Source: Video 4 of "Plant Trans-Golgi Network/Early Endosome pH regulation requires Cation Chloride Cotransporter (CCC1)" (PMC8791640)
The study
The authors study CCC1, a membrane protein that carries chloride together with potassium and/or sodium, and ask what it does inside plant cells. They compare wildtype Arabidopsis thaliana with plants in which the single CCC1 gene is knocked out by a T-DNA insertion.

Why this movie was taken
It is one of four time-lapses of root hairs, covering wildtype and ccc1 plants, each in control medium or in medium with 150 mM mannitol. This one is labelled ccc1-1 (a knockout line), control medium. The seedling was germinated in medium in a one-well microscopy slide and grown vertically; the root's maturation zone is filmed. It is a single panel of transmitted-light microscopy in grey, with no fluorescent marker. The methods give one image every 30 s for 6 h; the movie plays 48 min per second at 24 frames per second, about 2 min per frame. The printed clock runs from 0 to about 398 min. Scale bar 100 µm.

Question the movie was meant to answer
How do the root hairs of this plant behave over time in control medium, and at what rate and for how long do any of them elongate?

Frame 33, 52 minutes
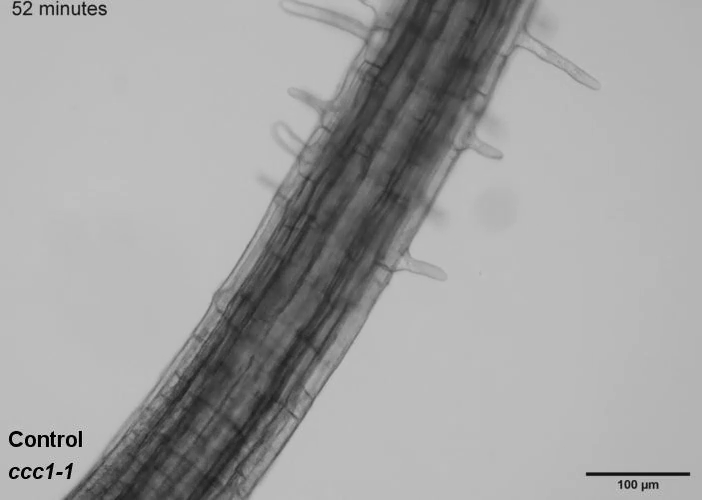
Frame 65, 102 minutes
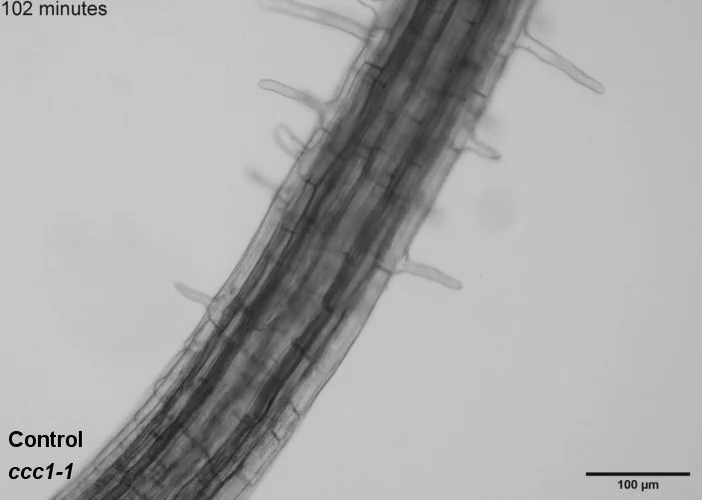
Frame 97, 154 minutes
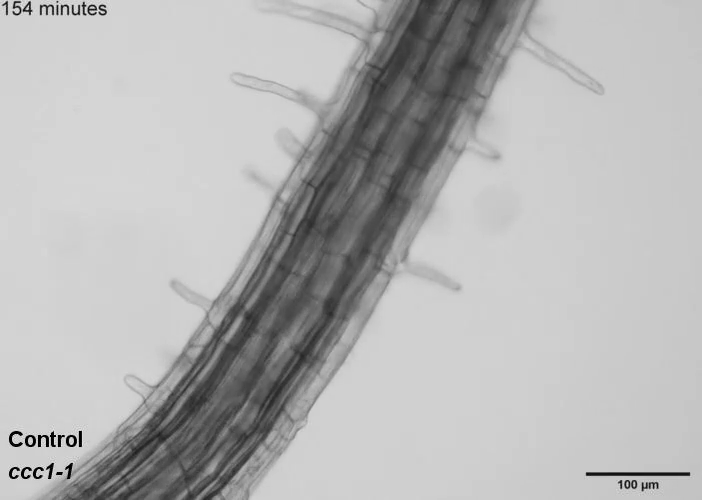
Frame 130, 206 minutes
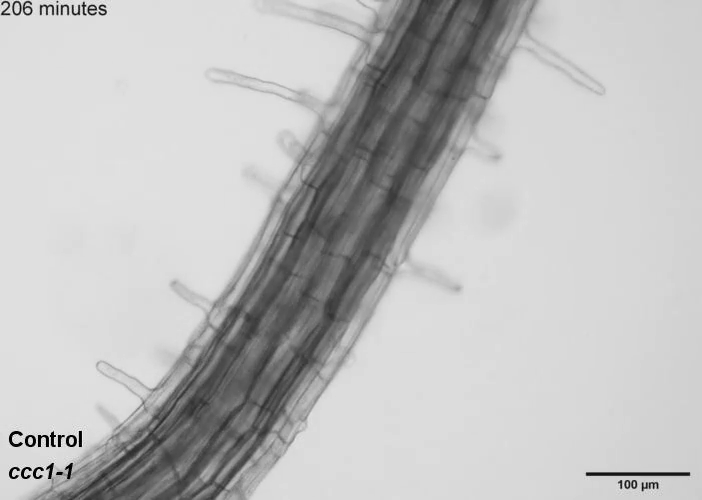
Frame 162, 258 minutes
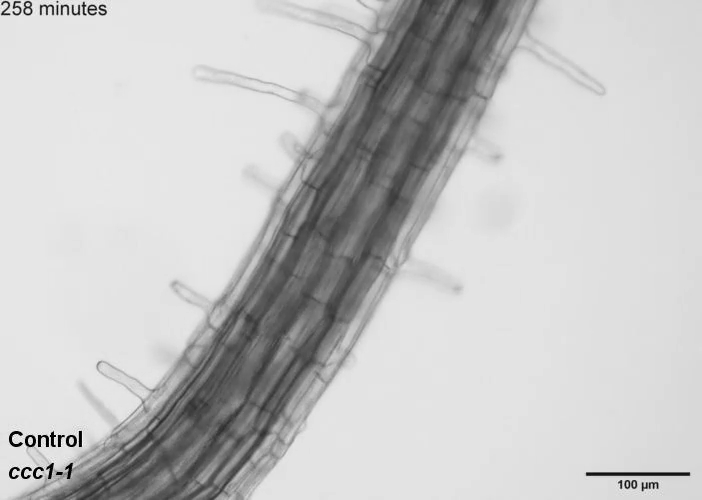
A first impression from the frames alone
Two modes of stopping: abrupt arrest of short hairs and a slow fade in the longest hair of the same root. Seen: several short tubes go from about 0.6 µm/min to almost no advance within roughly 10-15 min (near 37, 112, 200 and 250 min). The longest hair instead slides from about 0.55 to 0.25 µm/min and then to zero over more than 80 min. Stopped tubes stay intact and none restarts. Inference: a gradual fall in turgor or wall supply predicts a fade, whereas abrupt arrest looks more like a switch, such as collapse of the tip calcium/ROS focus or of secretion. In the earlier notes, the wildtype and mannitol hairs I measured decelerated over about 35-90 min, so sudden arrest may belong to the mutant in control medium. Few hairs were measured, and long hairs may simply slow more gradually.

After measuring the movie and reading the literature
Some root hairs halt within minutes
In one root lacking the CCC1 transporter, four of six short hairs went from steady growth to a standstill in about 4 to 16 minutes and never restarted during the film, while in one wildtype root on mannitol two of five hairs halted as sharply but grew on after about 20 to 45 minutes.

The limits come first. There is one root per condition, no reporter for calcium, ROS, secretion or turgor, and no focus stack to exclude contact, so neither cause nor genotype effect can be tested here.

Root hairs are tubes extended only at the tip. The first reader saw short hairs of this ccc1 root stop suddenly and its longest hair fade. After repeated frames are removed, kymographs show sharp corners for several short hairs and a bend for the longest. Four of six short hairs lose speed in 4-16 min. The clearest, 58 µm, takes 8 min; an ideal instantaneous stop would measure 4-8. The 132 µm hair takes 48 min, and another near 100 µm takes 44. But two short hairs slow over 20 min or more, one 100 µm hair takes 26, and stopping time rises with length in a graded way (Spearman 0.87, n=8). Two separate modes are therefore not shown in this root. Stop times differ and neighbours continue, against a shared disturbance.

The idea that sudden arrest belongs to the mutant in control medium is contradicted by two of five wildtype hairs on mannitol, which fall from 1.42 and 1.18 µm/min almost to zero in 8 min at 160 and 136 µm. After about 20-45 min a new tip leaves the side of the rounded old one, with a scar. Both later end slowly, over 74 and 68 min. This suggests that halt and fade are different events and that length alone does not set abruptness, as does a short ccc1 mannitol hair fading over 32 min. Contact with an obstacle remains possible for these hairs.

In the ccc1 root none of six short hairs restarts after its final stop, although one had earlier paused for ~6 min and recovered. Permanence cannot be assigned to ccc1: the restarting hairs differ in both genotype and medium, and no firm halt was found in wildtype control or ccc1 with mannitol. Three of five short hairs measured gain a dark tip after stopping; wall deposition is an inference, and two do not gain a clear one.

The paper plots mean curves only, reports equal growth duration, and sets aside hairs ending below 50 µm as having 'initiated, but did not elongate'. Four hairs here are in that class; the three fitted elongated at 0.42-0.79 µm/min before stopping. Figure 2 and Figure 4-figure supplement 1 were not opened as images. Early cessation in a slow-growing mutant is known from xik. What remains is a description of how individual hairs stop, which averaging and the length cut-off hide.

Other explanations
1. One continuum in which longer hairs slow more gradually. For: Spearman 0.87, R1 and R3 intermediate; this is the first reader's own refuting condition, met within this root. Against: 136-160 µm wildtype mannitol hairs halt in 8 min; a ~57 µm ccc1 mannitol hair takes 32 min. ~35%.
2. Contact with glass or an unseen obstacle, or tilt out of the focal plane. For: L2, L3 and R3 lie oblique or blurred; a tip resuming at an angle from its side could be deflection round something. Against: L5 stays sharp with no obstacle, bend or buckle visible. ~25% for some hairs, and it cannot be excluded for the wildtype mannitol pair.
3. Global disturbance. Against: asynchronous stops; illumination rises smoothly (161 to 207 grey levels). <5%.
4. Turgor loss. Against: tubes stay wide and intact, neighbours grow. Turgor not measured. ~10%.
5. Tip calcium/ROS or secretion collapse: compatible, untested.

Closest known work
Nearest opened: PMC3792037, myosin xik (passages). Same: single-hair growth traces, a mutant that grows more slowly and stops over an hour earlier than wildtype; latrunculin stops growth in ~5 min. Differs: the passages read do not compare sharp with gradual stops or describe halt and restart. Left as possibly new: the spread of stopping times among hairs of one root, and halt then side restart in two wildtype mannitol hairs.
Seen as abstracts only, not opened: PMC4783376 (RHS10 sets growth duration rather than rate), PMC11615431 (chitosan, callose and slowed hair growth), PMC10654324 (PRX102 loses tip polarity at growth termination, rice).
From memory, not opened: wall-integrity and cellulose-synthase-like mutants with arrest and resumed growth. Leads only; five searches were run.

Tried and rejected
80-20% times for wildtype control hairs: noise-driven, not used. ccc1 mannitol I: frame edge and blur. Hh: kink then slow growth, out of focus. Wildtype control B pause at ~65-72 min: small, no tip change visible. Dark cap as a universal mark of arrest: L2 and L3 lack a clear one; wildtype mannitol A reaches 1.5 and C only 1.0 during the pause; gradual ccc1 mannitol faders A and C reach ~1.1. Length as the only cause: contradicted by other movies. Two discrete modes within this root: not established.

